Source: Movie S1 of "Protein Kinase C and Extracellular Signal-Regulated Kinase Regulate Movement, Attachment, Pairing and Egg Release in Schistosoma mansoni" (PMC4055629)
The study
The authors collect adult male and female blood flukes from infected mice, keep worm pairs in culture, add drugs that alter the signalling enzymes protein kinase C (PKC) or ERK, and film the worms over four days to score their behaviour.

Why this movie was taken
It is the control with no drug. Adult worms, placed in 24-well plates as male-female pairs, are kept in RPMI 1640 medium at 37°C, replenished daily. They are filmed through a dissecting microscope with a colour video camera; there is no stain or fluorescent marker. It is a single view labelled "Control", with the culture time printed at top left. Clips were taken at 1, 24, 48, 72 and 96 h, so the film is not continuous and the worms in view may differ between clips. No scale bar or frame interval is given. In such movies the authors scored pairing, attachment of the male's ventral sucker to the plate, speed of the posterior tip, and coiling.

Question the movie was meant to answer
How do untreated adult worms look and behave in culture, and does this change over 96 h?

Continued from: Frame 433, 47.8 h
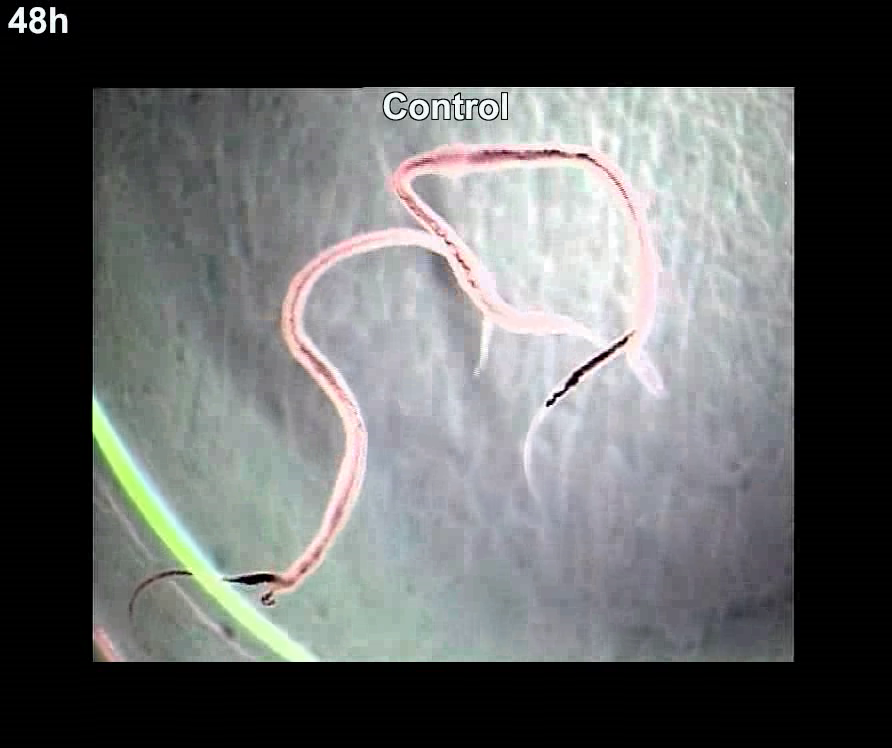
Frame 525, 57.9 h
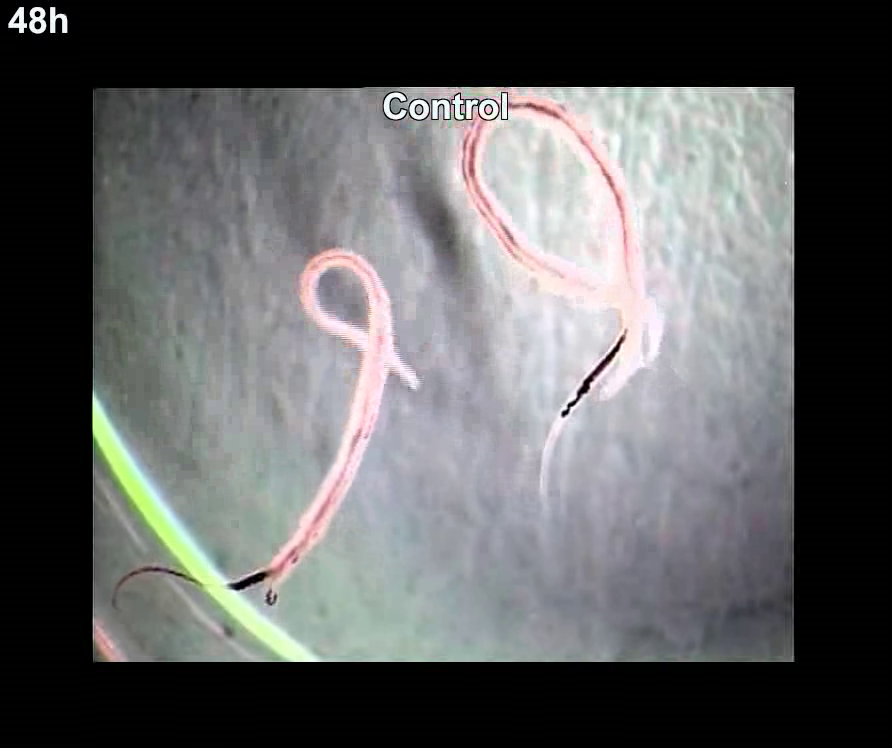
The pair near the well wall shows that the earlier slowing was only a brief pause, not the end of activity. The male first pulls his tail off the other worm, raises his arch and extends a thinner tail to meet it again, probably by squeezing with circular muscle. Then, in a fast final phase, he bends sharply and throws the tail across his own trunk in a tight loop. His lower curve straightens and his trunk looks thicker, so longitudinal muscle probably shortens him while bending him. Made this quickly, the loop need not be sustained coiling, but whether it reopens is not yet shown.

The other male pushes his angular bend outward, then rounds it into a teardrop as his tail reaches his front. His pale forebody curls toward his partner's exposed front, starting just before his tail tip slips past and shows beyond it. He is therefore bending the forebody himself, not merely having it overlapped, while the body just behind it stays put.

Both females stay attached. One swings gradually about 12 degrees nearer vertical, beginning before that forebody bends, through her own movement or a pull from her partner's straightening arch. The ring-shaped mark on the male near the well wall also stays fixed, so both males' anchorage still seems to hold, and the smoother haemozoin lines fit unfolding better than gut transport.

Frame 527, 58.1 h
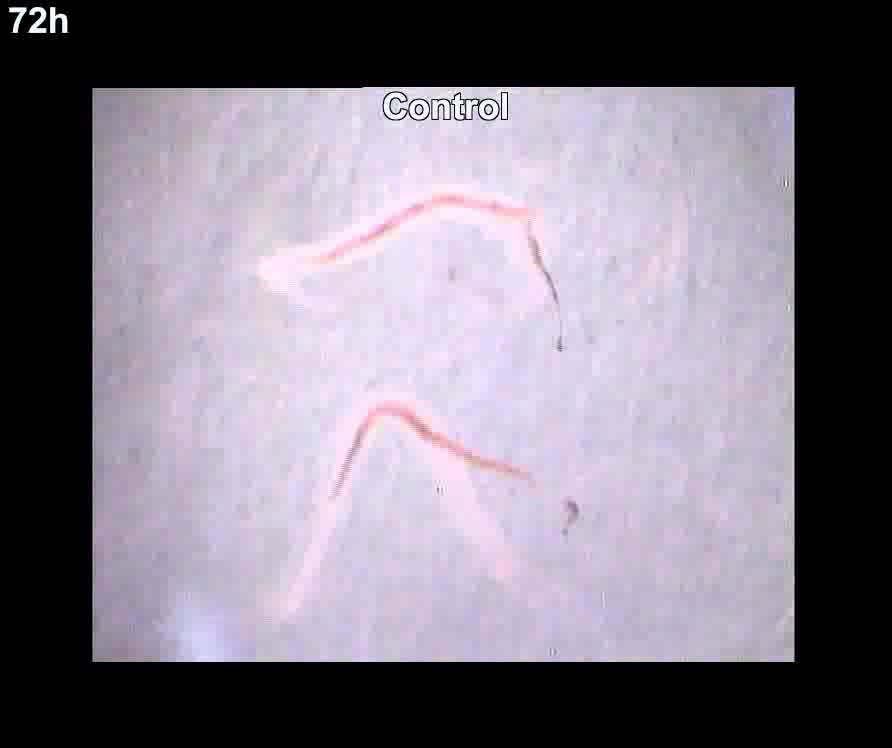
The film has cut to the 72 h clip, so these postures do not continue the 48 h movements, and the worms may be different. Two apparent pairs lie in open, extended shapes, so three days without drug has not left these animals tightly coiled. The cut came before the 48 h loop could be seen to reopen.

One pale, presumably male body forms a shallow arch with one end folded back, and a slender dark process leaves its other end, as expected of a female partly outside the canal. The other is bent into an inverted V, probably by inner-flank longitudinal muscle. A thin pigmented strand follows one limb over the bend, then diverges from the second limb. A male's own gut could not leave his body, so this is probably a female emerging, though an overlapping worm is possible.

Overexposure washes out the bodies, so the paler gut contents do not show haemozoin loss. Movement and sucker grip cannot yet be judged.

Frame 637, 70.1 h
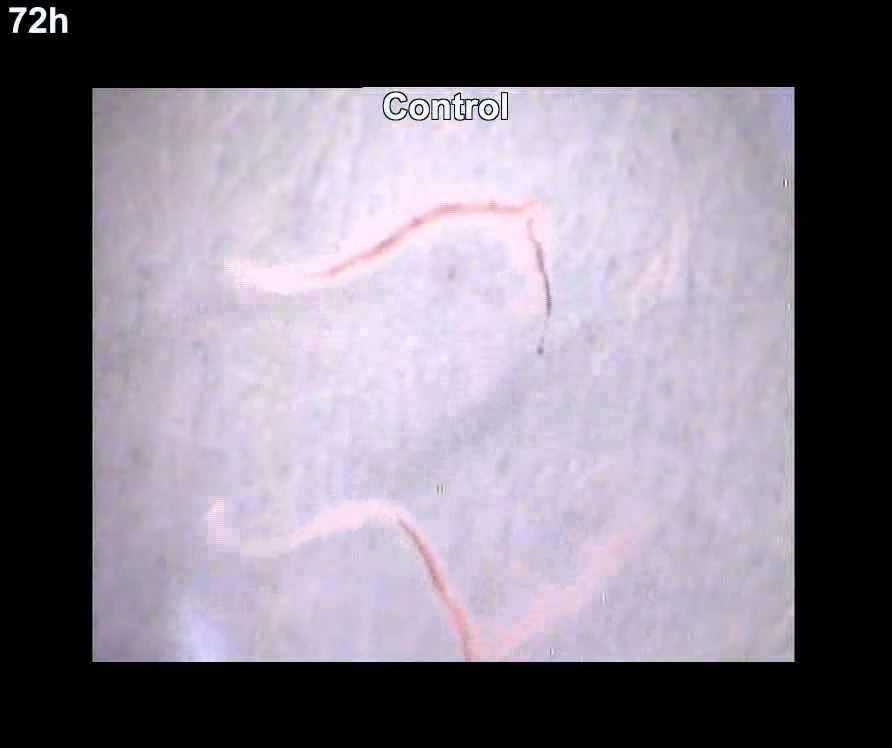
Both apparent pairs are moving actively at 72 h, so untreated worms can still bend reversibly. In the upper pair, the male repeatedly hooks and straightens his pale tail while his front stays nearly fixed, as a ventral sucker hold predicts. The female's exposed front, including its dark tip, swings away from his pale front end, then returns and passes beyond its start, which favours her own movement while still attached.

The other male first swings rapidly from an inverted V into an S and curls his tail. He then slowly uncurls it before his mid-body drops quickly and his tail rises, probably as longitudinal muscle shortens different flanks. His opposite end holds roughly its place in that last sweep, though anchorage is unproven.

The pigmented strand bows away from this male's body, probably the female bulging from the canal. A separate dark piece straightens from a hook and travels with them, so it is probably her exposed gut rather than debris. The final drop carries it and the lowest part of the bend out of view, so its loss from sight is no sign of separation.

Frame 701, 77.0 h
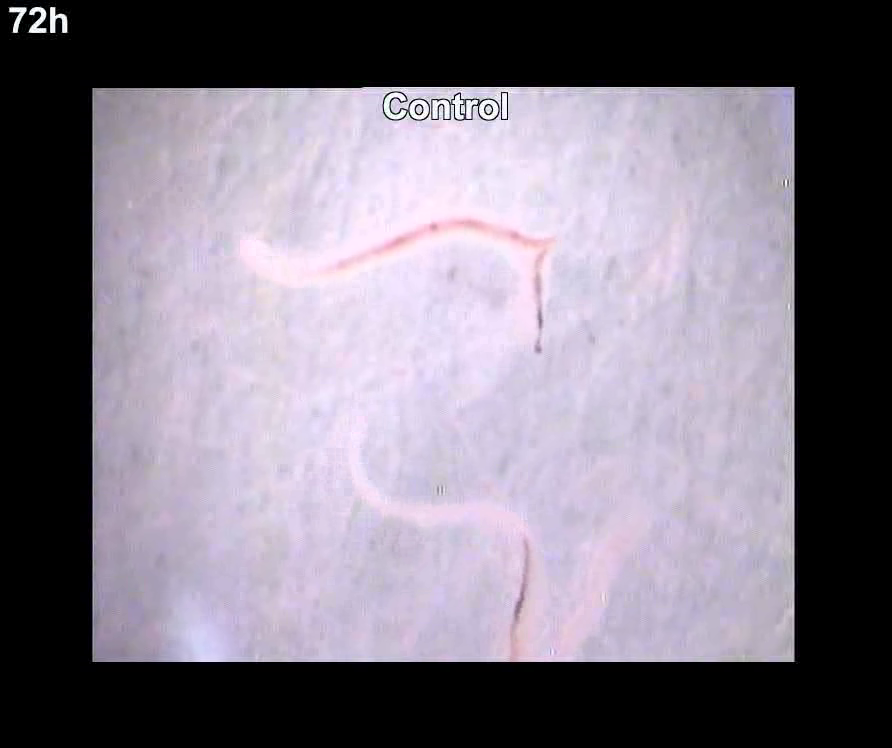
Both apparent pairs keep bending at 72 h, still without sustained coiling. In the upper pair, the male first straightens and reaches out with his tail, then arches again and draws it back with the tip raised, probably as circular muscle squeezes him longer before longitudinal muscle shortens him.

The bend where the female leaves him shifts one way, then back and beyond its start, while the dark tip of her exposed process stays put. The tip swung with her earlier in this clip, so it belongs to her rather than to the plate, and she may now be gripping with a sucker. His overexposed forebody seems to hang beside her with its free end shifting much less than the bend, so the pair could instead be held by his ventral sucker. Her exposed stretch straightens and shortens, by contraction or by sliding back into the canal.

The other worm's mid-body moves steadily toward its far limb, whose tip barely shifts, as an anchor there would predict. Its tail lifts fastest at the end. The pigmented strand now lies within the near limb, with a blacker stretch, probably from the female or gut rolling into view, so it gives no evidence of separation.

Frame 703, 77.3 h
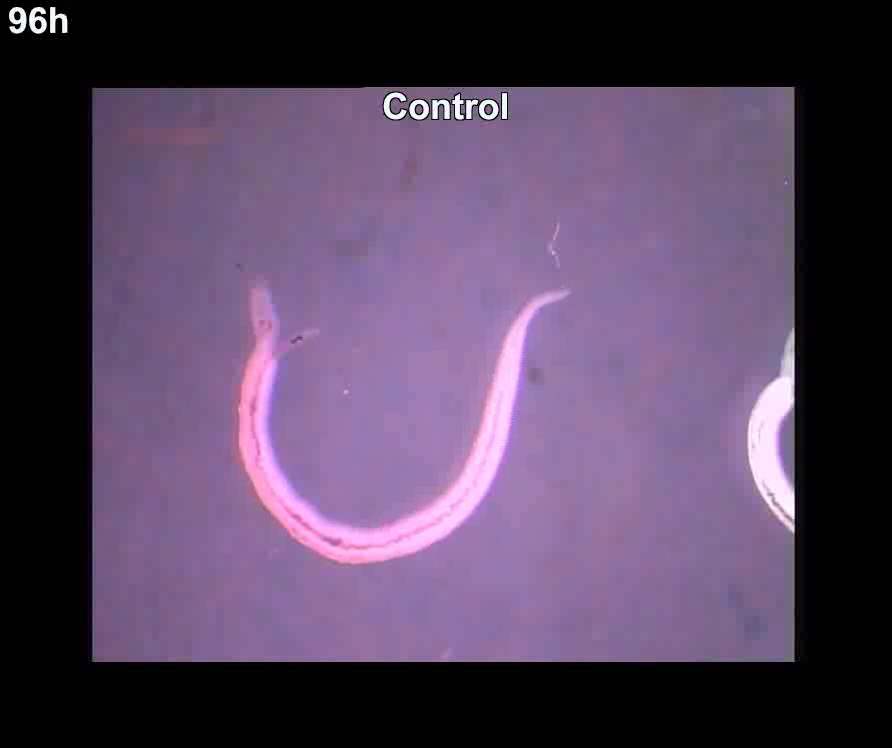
The film has cut to the 96 h clip, so these postures do not continue the 72 h movements, and the worms may be different. After four days without drug, the apparent couple in full view is still together. The broad, presumably male body lies in an open U with a narrow neck and tapered tail, and a slender process leaves just behind his head. Its pale tip and short zigzag of haemozoin fit a female's front end emerging from the gynaecophoric canal far better than debris, and the arrangement closely resembles the 1 h animal.

Longitudinal muscle probably holds the curve on light tone, since there is no tight coil. The body outline looks smooth and full, without gross swelling or collapse. Dark gut contents still run along much of the trunk as a fine wavy line, so haemozoin has not been wholly lost, although some of it may be hers. A second curved worm is only partly in view. Movement and sucker grip cannot yet be judged.

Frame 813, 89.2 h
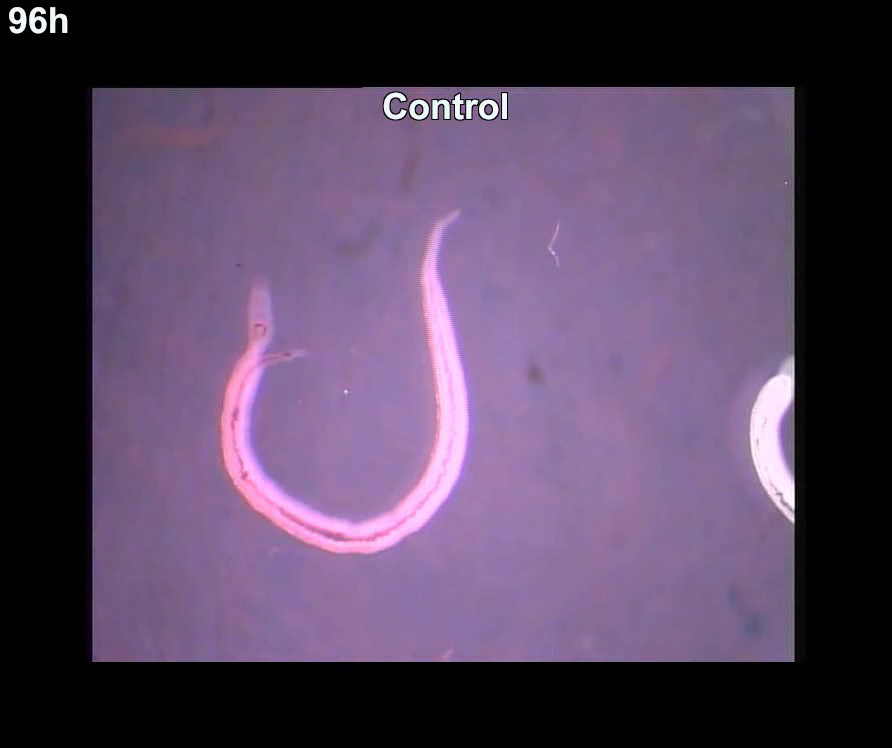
At 96 h the paired male is still bending actively, so four days without drug have not paralysed him or locked him in a coil. His tail starts slowly, sweeps quickly inward and up until the open U narrows, slows as its outward-hooked tip straightens, then swings partly out and in again. Inner-flank longitudinal muscle probably shortens, relaxes and shortens again. That second inward stroke is smaller and has already ended; the blurred edges at the end belong to a new outward swing just beginning.

His front arch bulges away from the tail while his head stays put, as a ventral sucker hold predicts. A ring-shaped mark at the base of the pale forebody, which could be that sucker or the gut looping round the oesophagus, barely shifts.

The female's exposed front draws back early, before the fast sweep, then extends and gradually lowers. Its haemozoin changes from a clump to a thinner line, so she is probably moving and stretching herself, although the male's arch could help pull her down. The pair stays joined.

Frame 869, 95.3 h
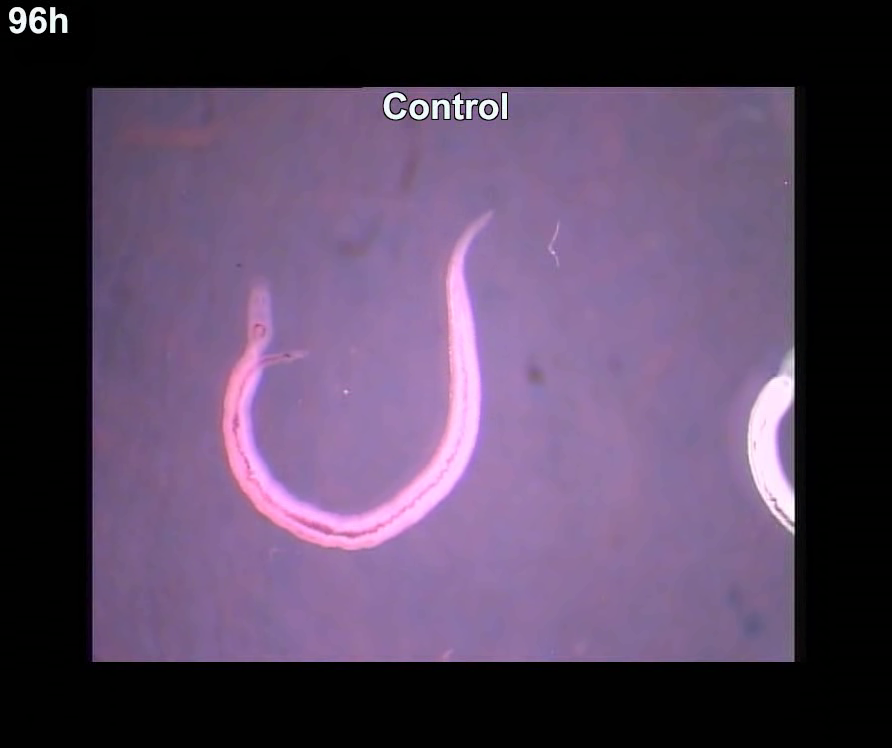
The paired male swings his tail out and in four times without tightening into a coil, carrying on the outward movement that had just begun at 89.2 h. Each outward turn reaches about as far as the last or a little farther, so the U slowly opens, and the later swings follow each other more quickly and become smaller. His tip hooks outward and relaxes on the way. Longitudinal muscle on the two flanks is probably shortening in turn, and the repetition suggests a rhythm rather than one relaxing bend, although elastic recoil may help each return. One short clip cannot show fatigue.

His head and the ring-shaped mark stay put, again as sucker anchorage predicts. The female's exposed front remains in place and scarcely changes, so her partner's bending does not dislodge her. The haemozoin lines show no clear transport.

The second worm's visible curve shifts slightly, probably a slow movement of its own. Untreated worms can therefore still bend reversibly at 96 h, and at least one pair is together, though possible changes of animal between clips prevent measuring any decline.

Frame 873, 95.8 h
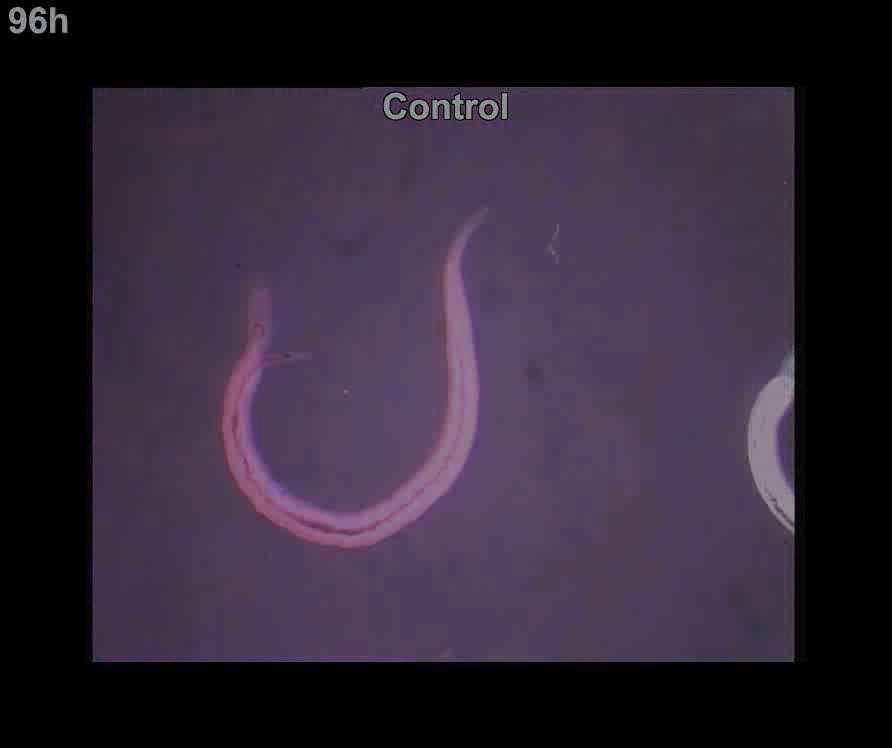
The paired male is beginning another slight inward tail swing at 96 h, reversing the outward movement that ended the last interval. His hind body is nearly still at first, then drifts a little toward his front, carrying the outward-hooked tip with it, while the broad U stays open. Inner-flank longitudinal muscle is probably shortening weakly against the tone that holds the curve, although so small a shift could also be elastic recoil. His head and ring-shaped mark hardly move, so the suspected sucker hold is not tested further.

The female's exposed front stays in place and lies marginally flatter, too small a change to separate her own movement from her partner's. The haemozoin lines keep their pattern, and the paling of body and gut is the clip fading out. The film therefore ends with a joined, uncoiled pair that still moves after four days without drug, but it cannot show whether speed or grip declined.

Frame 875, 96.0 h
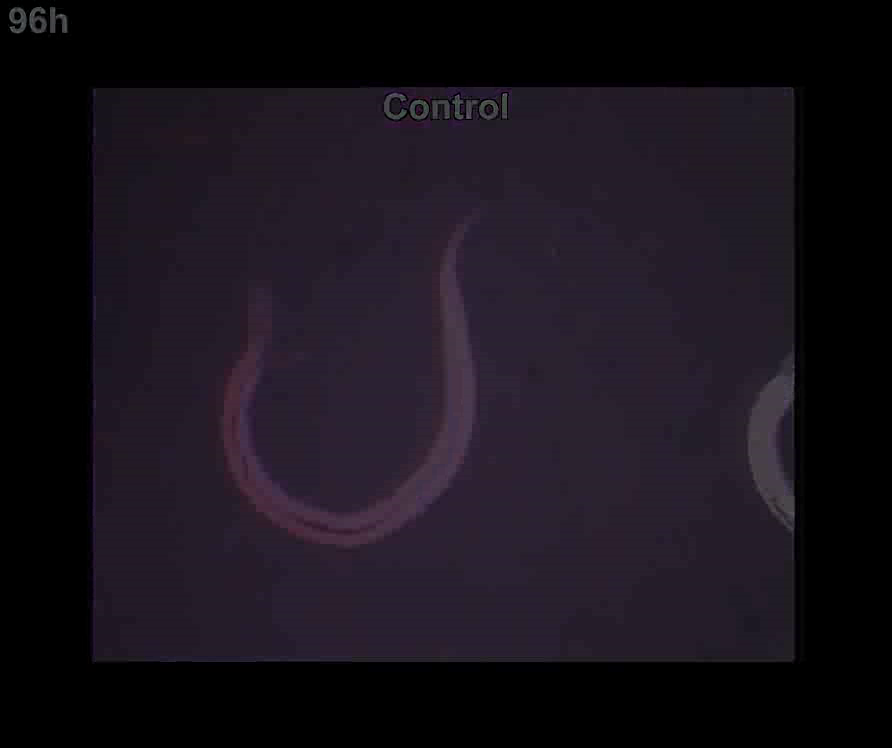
The paired male continues the slight inward tail swing he had begun, so that drift was a real movement rather than flicker. His hind body moves a little further toward his front, most toward the tail, and carries the outward-hooked tip with it while the base of the U stays put. Continued travel in one direction modestly favours weak shortening of inner-flank longitudinal muscle, although elastic recoil is still possible. His head and neck hold their place, as a ventral sucker grip would predict, but so gentle a swing barely tests it.

The clip is now fading out, so the near disappearance of the female's exposed front and the ring-shaped mark does not mean that she has withdrawn or that his sucker has changed. A faint trace of her remains in the same place. The darkest gut stretch at the bend also keeps its position, giving no sign of haemozoin transport.

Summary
Adult blood flukes bend by shortening longitudinal muscle on one flank while the other yields, and circular muscle probably squeezes the body longer. A male can hold the slender female in his canal while his front stays put, probably gripped by the ventral sucker, and his hind body sweeps.

By the printed clock, an apparent pair at 1 h curled from an open C into a crossed ring, then partly released it, growing longer and thinner during the first sweep. At 24 h two slender, overlapping worms closed and reopened a loop, with no pairing visible. At 48 h two apparent males bent actively, each with a dark-gutted female protruding near his front; one threw a tight loop just before the cut. At 72 h two apparent pairs hooked, straightened and stretched. At 96 h a joined pair still made repeated, reversible tail swings, ending with a slight inward one as the clip faded. Haemozoin patterns mostly followed body shape, without clear lasting gut transport.

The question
The movie answers this partly. Untreated worms look intact, bend reversibly and show no sustained coiling at any clock time, although the last 48 h loop was not seen to reopen. None resembles the many-turned coils seen at 1 h in the study's PKC-inhibitor movie. Apparent pairs are present at 1, 48, 72 and 96 h (frames labelled 1.0, 47.4, 77.0 and 96.0 h), but not resolved at 24 h. Males' fronts usually stay fixed, as sucker attachment predicts. A ring-shaped mark at the base of the forebody, possibly the ventral sucker, barely moved at 48 and 96 h, but no grip is seen directly. At 72 h one male's bend behind the forebody shifted, without clear loss of hold. General appearance and bending ability therefore persist to 96 h. A gradual change in speed, pairing or grip cannot be measured, because clips are short, few worms are visible and animals may differ.

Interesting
1. The female's exposed front sometimes moved out of step with her partner (1, 72 and 96 h). At 72 h her dark tip first swung with her, then stayed put while the bend beside her shifted, so she may steer or grip for herself. Confidence is moderate for movement, low for grip, since his sucker could hold both. Track both bodies at high magnification and image the suckers from below.

2. Forebody, front arch, mid-body and tail bent separately, as when the arch sank while the tail reversed at 1 h, or when forebodies swung ahead of a still base at 48 h. Local nerve circuits may control body regions semi-independently. Confidence is high for the separate bending, low for the cause; passive mechanics could contribute. Track curvature along the body, then compare intact worms with severed fragments.

3. Gut contents looked dense at 1 h and in exposed females at 48 h, but finer in the 96 h male. Worms without blood may lose haemozoin, or sex, animal and exposure may differ. Confidence is low. Follow individual worms under fixed lighting, with and without red cells, and measure haem in worms and medium.

